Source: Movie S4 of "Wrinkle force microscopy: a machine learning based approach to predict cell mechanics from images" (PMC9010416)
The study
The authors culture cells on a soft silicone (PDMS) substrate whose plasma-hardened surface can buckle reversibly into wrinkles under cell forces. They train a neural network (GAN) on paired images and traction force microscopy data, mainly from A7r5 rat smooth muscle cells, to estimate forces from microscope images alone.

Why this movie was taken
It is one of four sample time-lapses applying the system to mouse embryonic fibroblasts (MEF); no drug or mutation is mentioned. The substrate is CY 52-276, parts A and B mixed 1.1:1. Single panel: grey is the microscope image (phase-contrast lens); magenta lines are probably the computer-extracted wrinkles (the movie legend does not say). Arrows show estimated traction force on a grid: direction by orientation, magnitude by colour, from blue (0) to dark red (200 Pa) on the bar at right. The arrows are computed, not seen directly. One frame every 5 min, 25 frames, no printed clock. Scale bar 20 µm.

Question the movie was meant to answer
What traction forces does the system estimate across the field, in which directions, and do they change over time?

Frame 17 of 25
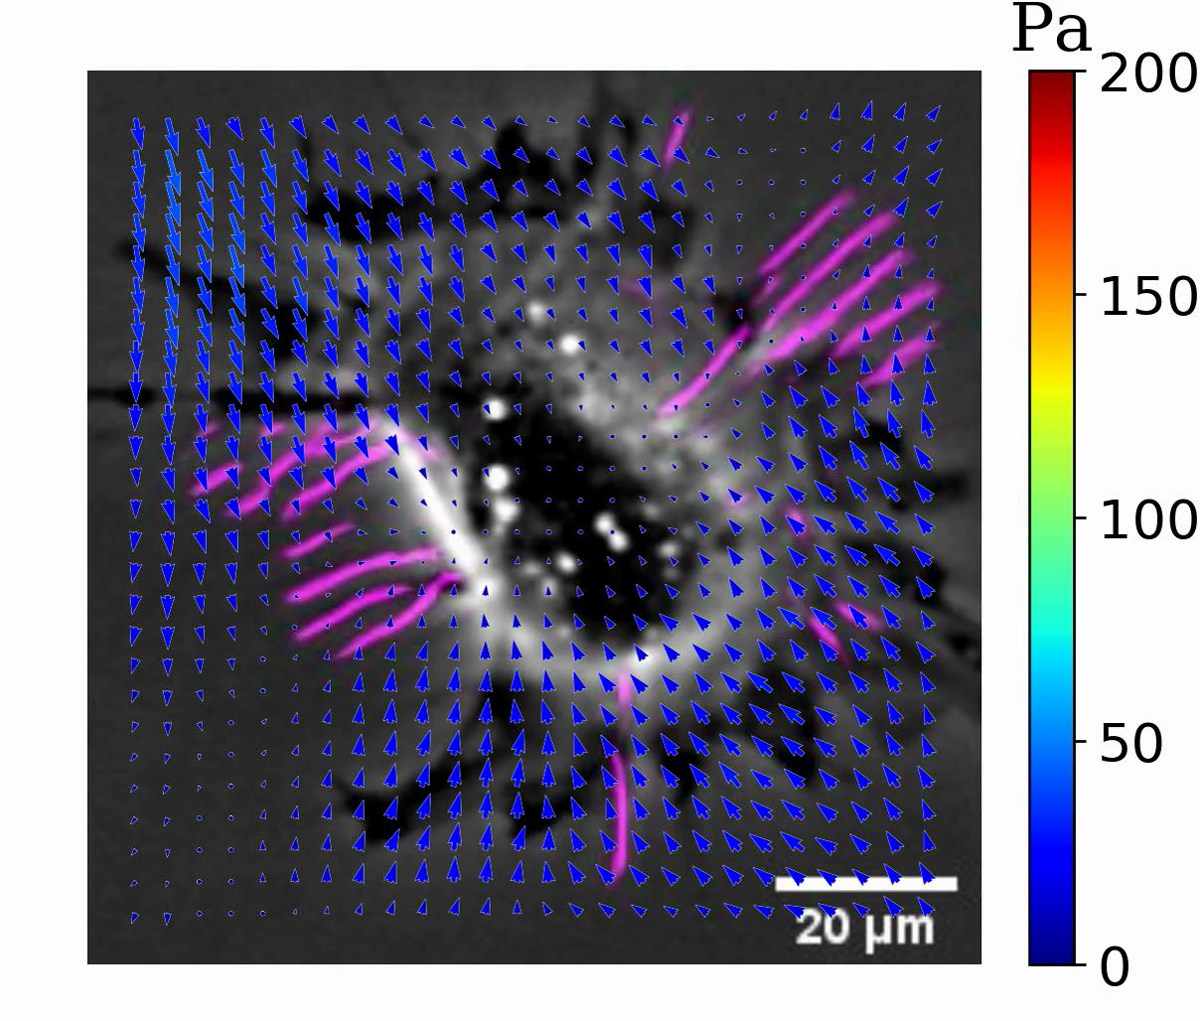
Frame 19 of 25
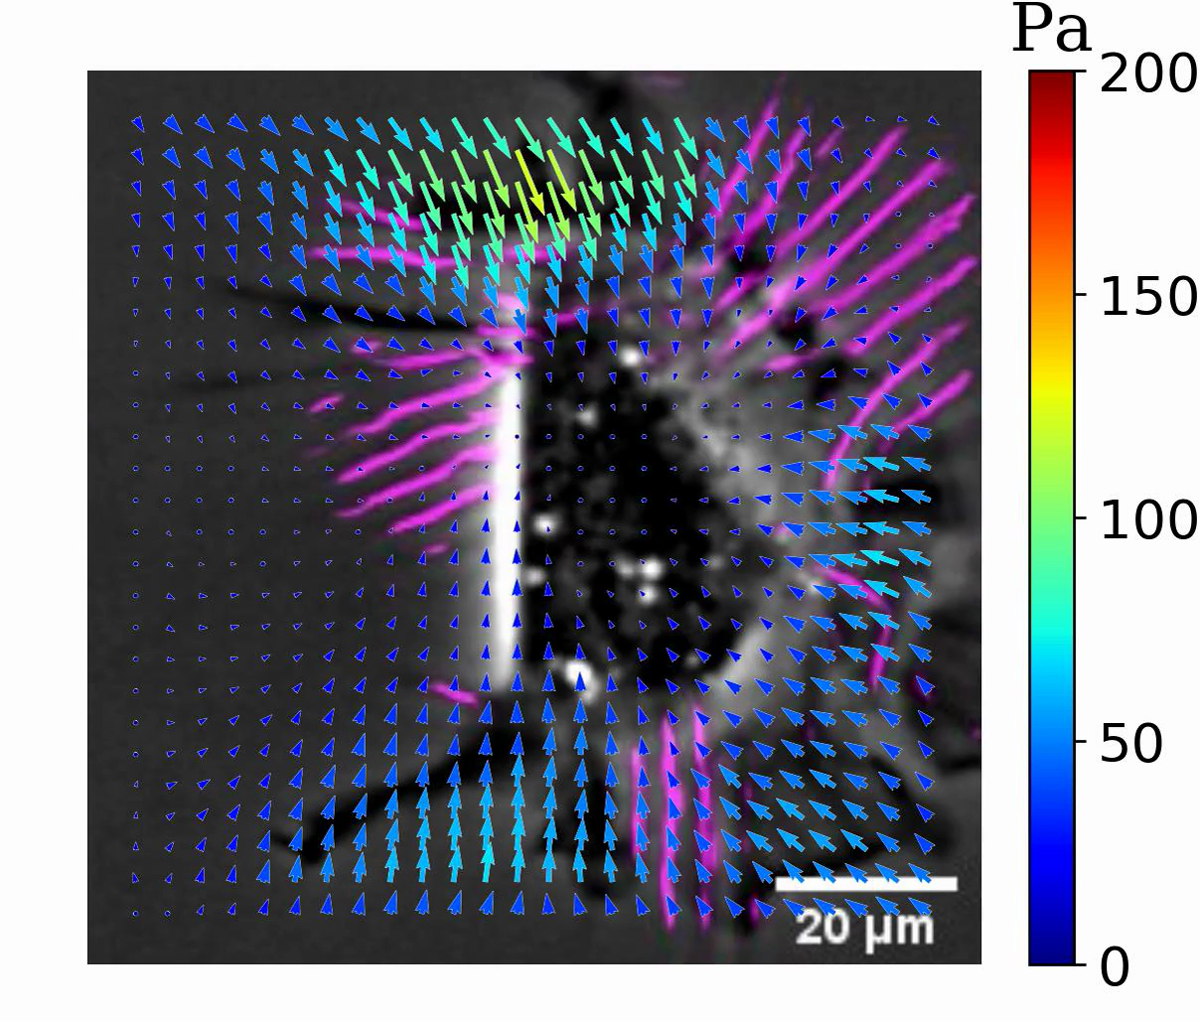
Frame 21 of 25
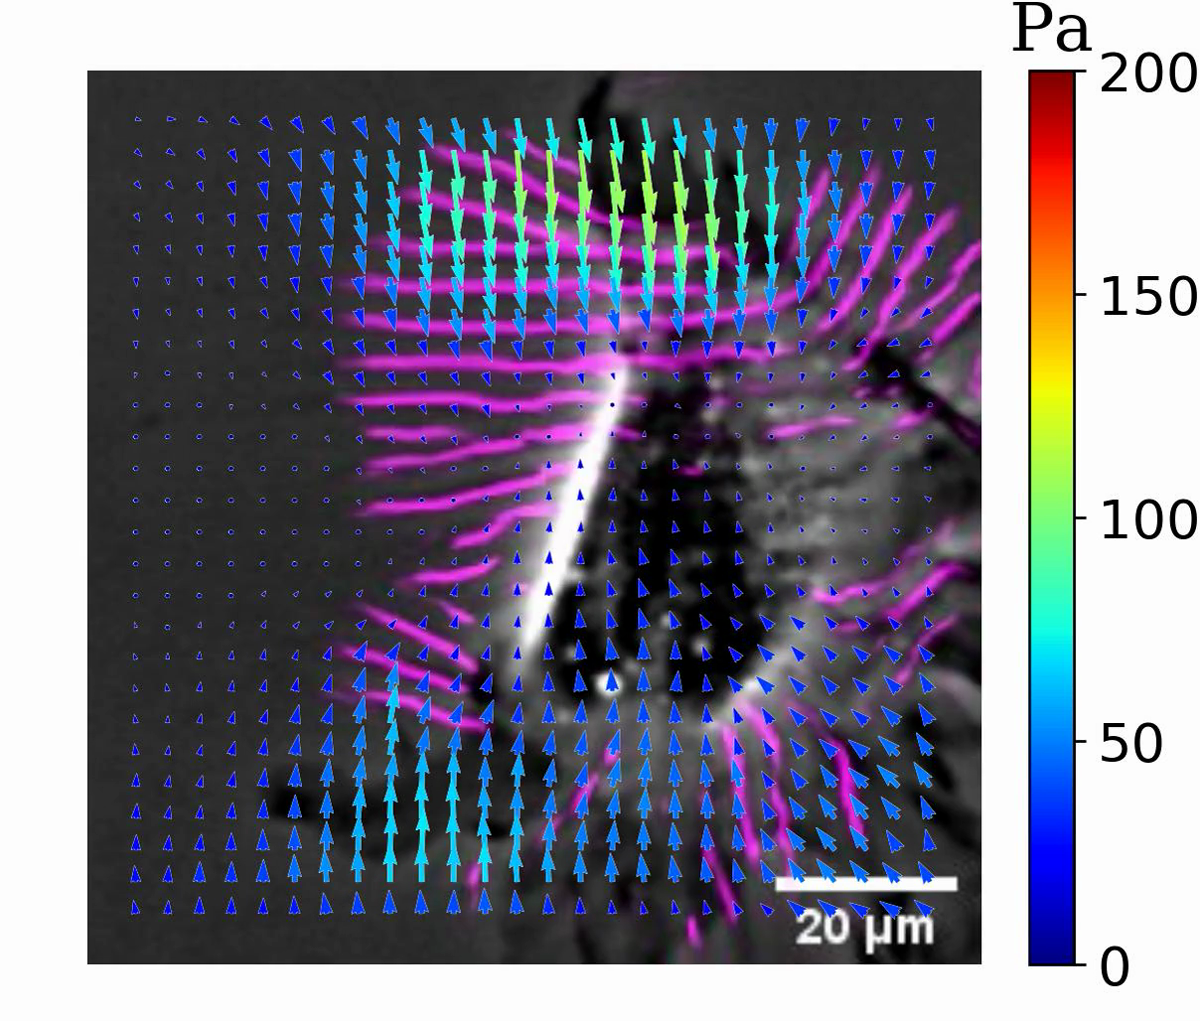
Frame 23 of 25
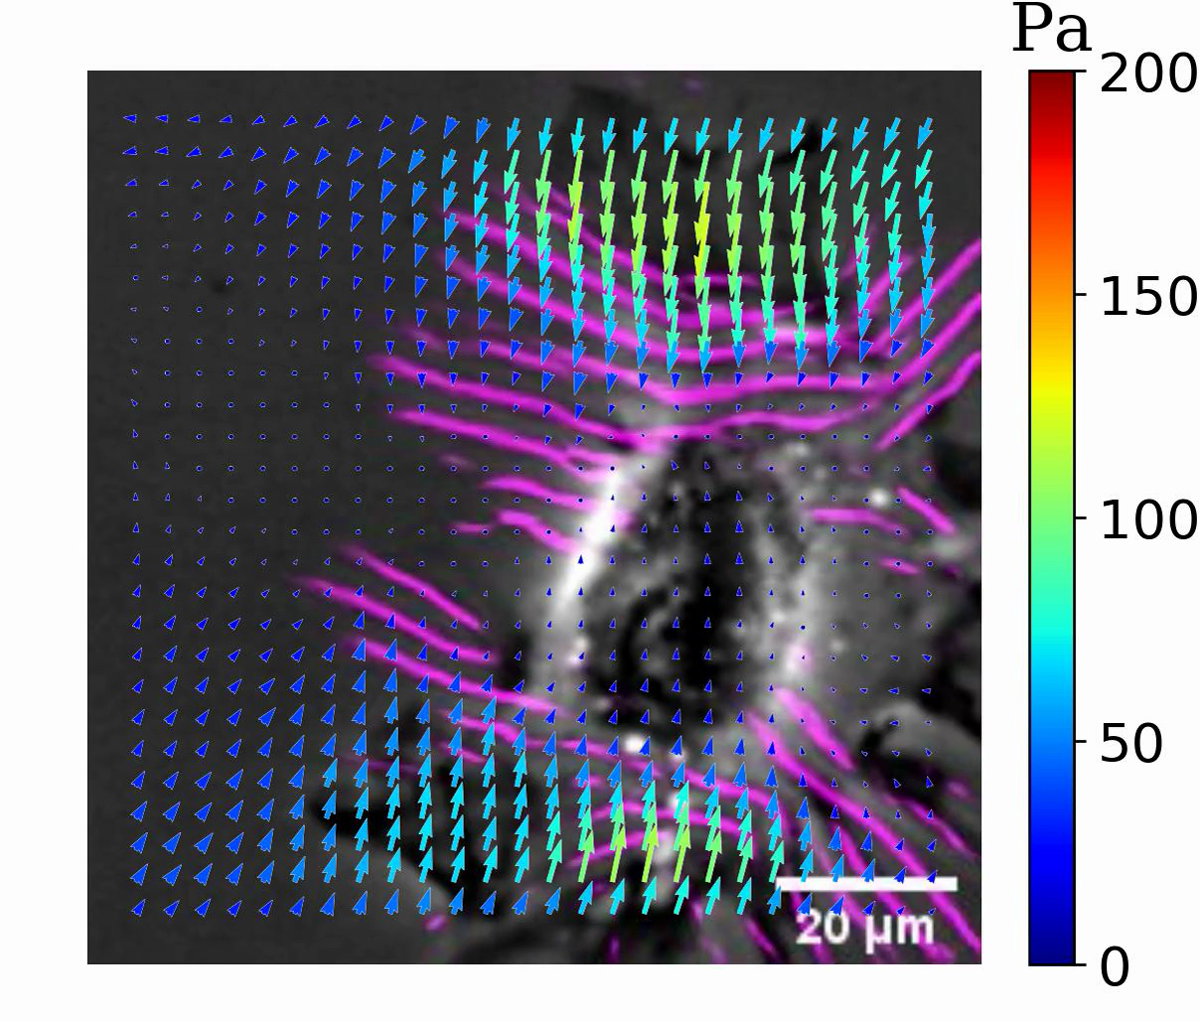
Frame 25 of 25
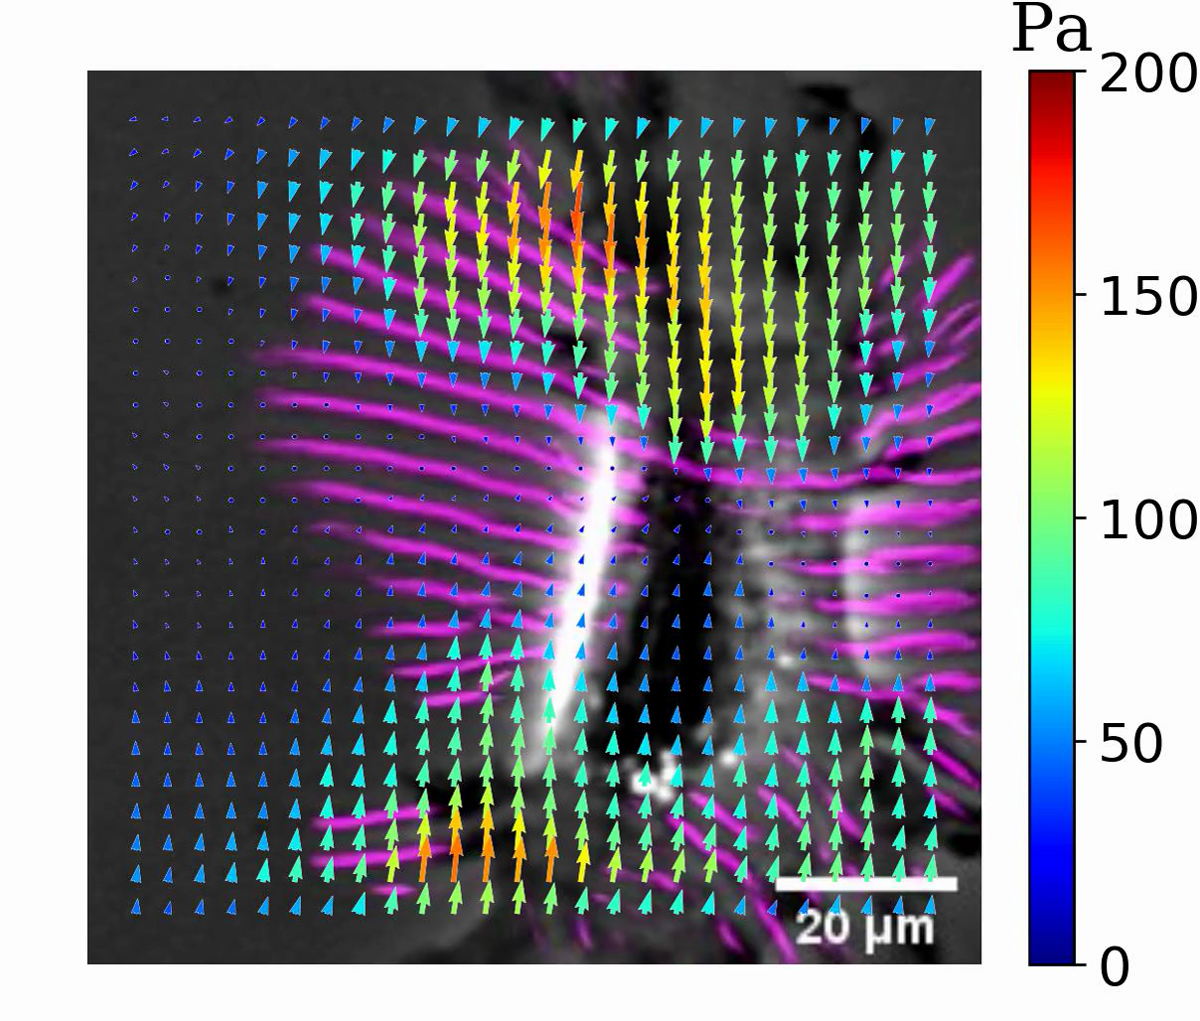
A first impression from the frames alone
A rear-side process appears while the straight edge is short and soft, and is gone once the edge tightens. Seen: the thick straight rear margin is nearly 40 µm long in frame 21 but only about 20 µm in frames 22-24, with its lower half soft or missing. In frame 24 a dark wedge-shaped process points backward from that missing part, with folds running along and beyond it. In frame 25 the edge is again straight and about 40 µm long, and the wedge is gone. Established: contractile cables and membrane tension can suppress protrusion in other cells. Inference: the rear edge may act as a reversible barrier that allows protrusion locally when it loses tension. The wedge could instead be an older lower-rear process passively swept upward and then withdrawn.

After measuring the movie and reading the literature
Cell's rear edge shortens around a brief spike
In one event in one mouse fibroblast, the straight bright edge at the back of the cell shortens beside a small foot that was already there, the foot grows briefly into a spike, and the edge is long again once the spike is gone; whether the edge is simply hung between footholds or lets go of a barrier was not tested.

What cannot be settled comes first. This is one event in one unlabelled cell at 5-min steps. Edge tension, adhesion and actin assembly were not imaged, and no cut was made, so every causal reading is inference.

This fibroblast pulls on silicone that folds under it. Its back is marked by a bright, straight margin. The first reader saw the margin halve, a spike appear behind it, and the spike vanish when the margin was long again, and proposed a reversible barrier to protrusion.

The sequence is there, with corrections. The margin measures 37 µm in frame 21, 19-22 µm in frames 22-24 and 40 µm in frame 25; a looser threshold still gives 37 µm in frame 22, so its lower half first dims. A 17 µm dark process is clear in frame 24 and gone in frame 25. A background speck hardly moves, so the field did not jump.

The process did not start when the edge softened. A dark foot already sat at the lower end of the long edge in frame 21. It is separate from the larger lower process from frame 22. It then lengthened, base to tip, from 3.6 to 13.4 µm between frames 23 and 24.

I favour an edge strung between footholds, but only at 45%. The lower end of the edge is nearer a dark process than its midpoint in 7 of 8 frames, and an edge in Movie S3 divides at a foot. Folds increase around the wedge. Against this, the foot's base moved about 7 µm, the one exception is frame 22, frames 23-24 are not specific, and pinning does not explain the lengthening. A chance corner protrusion, or an old foot dragged upward, remains open.

The barrier idea does worse. The foot precedes the shortening, whole-field estimated force does not fall, and in Movie S3 frames 7-9 a foot stands with bright edge on both sides. In its favour, shortening precedes the large wedge and estimated force near the rear dips from 62 to 38 Pa in frame 22; those arrows are network predictions with 38-41% error in fibroblasts.

The full sequence repeats in 0 of 3 other movies. None of the six figures or the supplements I read describes it. Edges hung between adhesions are established (PMC8391736), as is suppression of rear protrusion by contractile bundles (PMC3718327). What is left is a single instance. Low interest.

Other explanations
1. Independent short-lived protrusion at a corner, about 20%. For: processes come and go all round this cell; pinning does not explain elongation; proximity is unspecific in frames 22-24. Against: the foot was already at the edge end in frame 21. 2. Old corner foot passively dragged up the rear, about 15% (raised). For: base rises about 7 µm; it adjoins the lower process in frames 19-21. Against: base-to-tip length grows from 3.6 to 13.4 µm in one step; the lower process itself stays behind. 3. Reversible tension barrier, the first reader's idea, about 12%. For: shortening by frame 22 precedes the wedge in 24; wedge gone when the edge is long; pixel-weighted arrow estimate near the rear falls 62 to 38 Pa (p95, frames 21 to 22), 52, 51, then 96 in frame 25. Against: foot present before shortening; whole-field p95 does not fall (100, 107, 107, 107, 143 Pa); folds increase round the wedge; in S3 frames 7-9 a foot stands at a bright edge. Arrows are network output (38-41% magnitude error) and do not measure edge tension. 4. Optical or overlay artefact, about 3%: halo and opaque folds change outlines, but dark cell material shows outside the overlay. Rest: unknown.

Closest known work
Nearest opened: PMC8391736: contours form inward actin arcs between adhesion sites, radius rising with spanning distance. Same: edge set by two anchors. Differs: U2OS cells on micropatterns and in collagen with actin and myosin labels; left as new is one unlabelled fibroblast edge shortening and lengthening again on a wrinkling substrate. PMC3718327 (opened): review stating that ventral stress fibres suppress protrusion at the trailing edge, citing Vicente-Manzanares 2008. Same: the first reader's general idea; differs: no reversible local event. PMC2575793 (that 2008 paper; tried, not available). PMC4900667 (abstract opening only): membrane tension limits actin assembly in neutrophils. PMC10881163 (abstract opening only): fibroblasts show irregular abrupt trailing-edge retractions.

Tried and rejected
Frame shift or splice: static speck stable in frames 21-25; no duplicated frames. One-threshold length: second threshold shows the frame-22 drop is mainly dimming. Wedge as the lifted lower process: both seen together. My own first claim that the foot stayed in place: rejected by its base moving about 7 µm. My claim that the edge always ends within 4 µm of a process: the measured range is 1.7-5.9 µm and the midpoint control beats it in frame 22. Axis profile in frame 25: two dark samples between folds, ambiguous. Arrows as a test of edge tension: rejected. Movie S3 proximity: the left end is nearer than the midpoint in 18 of 21 frames, but segmentation merges or splits in several frames and folds may count as dark.

